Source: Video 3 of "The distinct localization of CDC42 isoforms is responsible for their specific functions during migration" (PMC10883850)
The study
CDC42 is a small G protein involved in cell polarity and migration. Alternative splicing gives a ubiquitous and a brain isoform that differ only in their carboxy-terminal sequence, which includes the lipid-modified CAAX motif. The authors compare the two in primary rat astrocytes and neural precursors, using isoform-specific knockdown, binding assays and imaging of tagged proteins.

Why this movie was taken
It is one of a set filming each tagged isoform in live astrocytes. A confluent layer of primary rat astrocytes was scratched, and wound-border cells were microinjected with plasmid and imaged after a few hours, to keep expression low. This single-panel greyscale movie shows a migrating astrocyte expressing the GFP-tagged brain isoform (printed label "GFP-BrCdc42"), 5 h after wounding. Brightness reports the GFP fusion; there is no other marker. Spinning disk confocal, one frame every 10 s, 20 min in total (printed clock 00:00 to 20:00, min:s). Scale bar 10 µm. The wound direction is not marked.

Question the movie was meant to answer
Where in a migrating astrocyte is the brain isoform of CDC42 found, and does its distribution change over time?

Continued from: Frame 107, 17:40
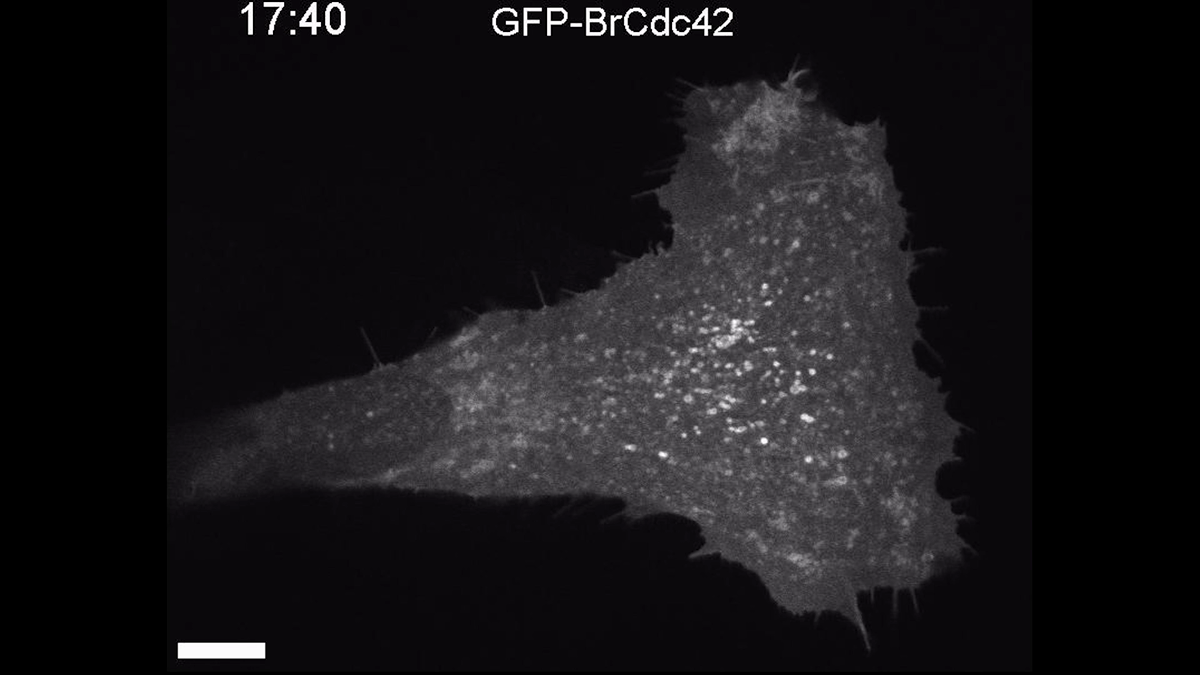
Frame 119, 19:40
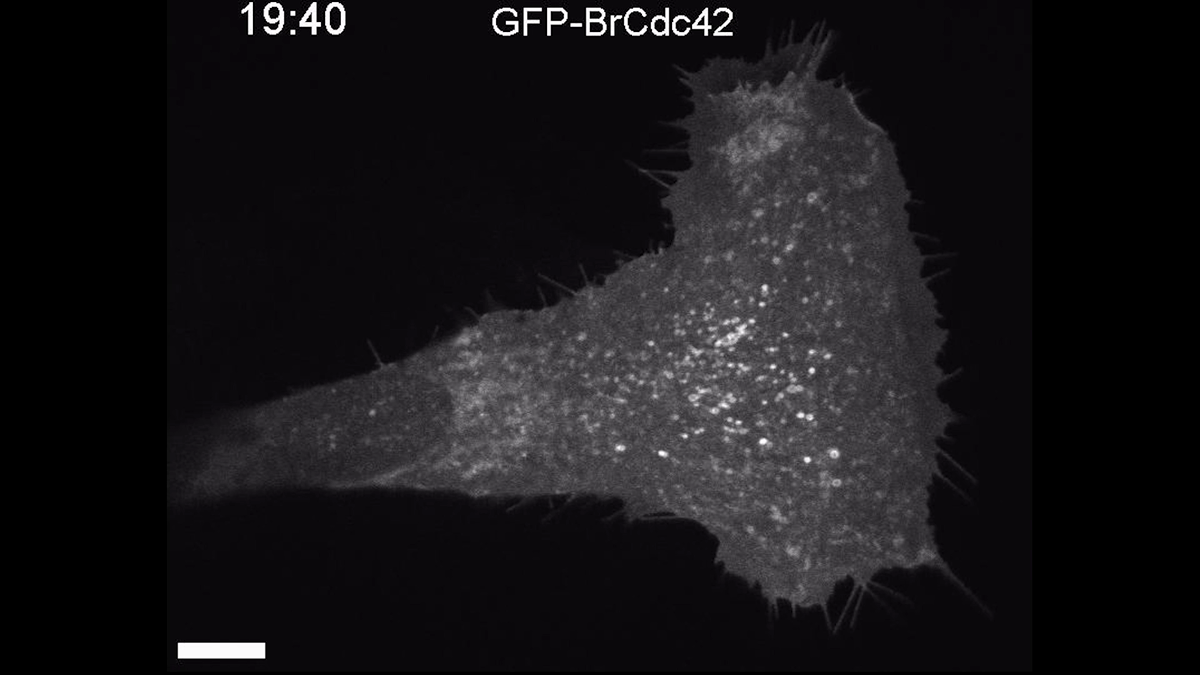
The astrocyte resumes the cycle at the corner beside the mottled patch, after a longer pause. A GFP-BrCdc42 arc forms at 18:00, more than 150 s after the last, so the rhythm is irregular. By 18:20 dim, spiked membrane lies ahead of the line, which breaks into mesh by 18:40. The corner then narrows to a point and withdraws about 4 µm, leaving a long strand that is probably a retraction fibre anchored by adhesion. The lobe across the notch shows the same line-to-mesh sequence, then a V-shaped edge line at 19:20 that fades by 19:40 as its flank draws back.

The far tip gives the closest look at a ruffle's fate. A curled ridge loops around a dark gap about 3 µm across at 17:50, but the gap fills with dim lamella by 18:10 and the structure flattens into a pointed extension. This cup flattens out without leaving a visible vesicle. The tip then extends a dim lamella with long filopodia beyond brighter mesh, while the far corner gains an edge line at 19:00-19:10 and another by 19:40. Advance still lacks visible enrichment.

The vesicle cluster and prenuclear pool persist. The elongated profile beside the front ring now appears as a round ring, favouring a neighbouring vesicle over a lasting tubule. The isoform thus keeps stable internal pools while its edge signal is transient.

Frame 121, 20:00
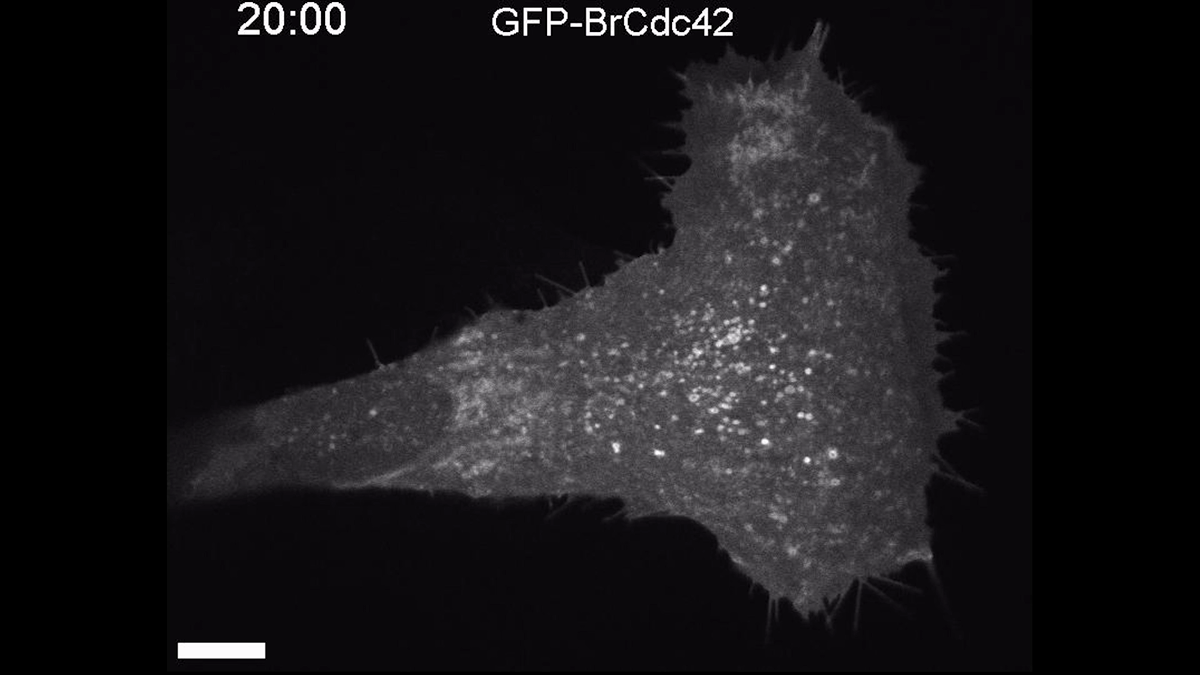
The astrocyte ends the movie still trading protrusion against retraction. At the far front corner, dim lamella spreads about 2-3 µm past the GFP-BrCdc42 line, which has broken into faint inner streaks by 20:00, and the nearby front margin also gains. The corner beside the mottled patch does the opposite: a bright line sharpens along its lower edge by 19:50 as it draws in, while its probable retraction fibre fades. The lobe's outer flank withdraws about 2 µm, smooths and gains a thin bright edge.

The vesicle cluster and prenuclear pool remain. One spot near the cluster's rear becomes two-lobed, perhaps overlapping vesicles; the sharper nuclear border and puncta probably reflect focus.

Over 20 min, the brain isoform thus occupies lasting vesicles and prenuclear membranes, while its edge signal comes and goes, mostly with retraction or folding. Without a membrane marker, recruitment cannot be separated from stacked membrane, and dim lamellae do not exclude locally active CDC42, since GFP reports location rather than GTP loading.

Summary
CDC42 acts on membranes, and its lipid-modified tail helps decide which ones. In this polarised astrocyte, GFP-BrCdc42 occupied a diffuse pool, the limiting membranes of ring-shaped vesicles, and mottled membranes ahead of the probable nucleus. The vesicle cluster persisted from 00:00 to 20:00, although its initial row loosened. Sharpness exchanged between vesicles and prenuclear membranes at 08:00-08:10, so these pools probably lie at different heights.

The front kept cycling: dim lamellae spread, lifted, formed bright edges and collapsed into mesh before spreading again (for example 09:00-10:10 and 14:30-15:40). Across the movie, bright stretches of margin were moving inward at about 0.2 µm per 10 s, then outward 20-40 s later. Not every withdrawal brightened (mid-front, 11:20). Intervals ranged from about one minute to nearly three. Adjacent stretches often differed in timing, suggesting local control, but the two front corners often brightened within 20 s of each other until about 06:40, so some timing may be shared.

The front margin ended only about 1 µm back on average, with most of the loss beside one corner in the first two minutes. The fan widened from about 48 to 65 µm, mostly by 08:00 and again after 17:00. The patch behind one corner largely dispersed, while a similar mesh built up at the far tip.

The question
The movie answers partly. The brain isoform is on vesicles concentrated in the front half of the cell, on prenuclear membranes and in a diffuse or plasma-membrane pool (clearest at 00:00, 08:00 and 20:00). The internal pools persist, while edge signal is transient, accompanying withdrawal or folding (04:40-05:00, 09:30-10:10, 12:50). Advancing lamellae show no visible enrichment (07:50, 20:00).

In a separate movie of the study, the ubiquitous isoform looks largely diffuse, without a comparable vesicle cluster, yet also brightens along curled edges and ridges. Edge lines are therefore not special to the brain isoform, which favours folding or local thickness; the vesicles are the likelier isoform difference. In another movie, cherry-tagged brain isoform and N-WASP share some vesicle membranes, described there as endocytic. Vesicle and Golgi identity remain unproven in this cell, recruitment is not excluded, focus shifts confound internal brightness, and GFP does not report CDC42 activity. These are single cells at different expression levels.

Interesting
1. Front vesicles drift steadily rearward by about 2 µm in 20 min, while prenuclear membranes move about 1 µm forward, so the pools converge. Against this, one vesicle runs about 4 µm rearward in 20 s (11:20-11:40). Tethering within slowly flowing cytoplasm, with occasional motor transport, could explain both. Confidence is high for the drift, moderate for the run's identity, low for mechanism. Test: z-stack tracking with endosomal markers, microtubule dyes and nocodazole or myosin inhibition.

2. Edge lines break into strands and mesh behind renewed lamellae (09:30, 16:10), yet a compact oval disperses (16:40-17:40) and a curled cup refills (17:50-18:10) without a visible vesicle. Large-scale uptake from these folds therefore gains no support; small carriers could be missed, since CDC42 with GRAF1 drives leading-edge endocytosis in HeLa cells (PMC4712783). Retraction-linked recruitment also has a precedent: IQGAP1, a reported CDC42 partner, concentrates in retracting areas of melanoma cells (PMC5730206). Confidence is moderate for folding, low for uptake. Test: co-image a membrane marker, F-actin and IQGAP1, add dextran, and compare a tail-swapped CDC42 by ratio imaging.

3. The fan widens through lamellae at its sides while its front margin does not gain. The cell may be broadening or reorienting its protrusion; the wound direction is unmarked. Confidence is high for widening, low for its meaning. Test: film longer with the wound in view, alongside a CDC42 activity sensor and isoform-specific knockdown.

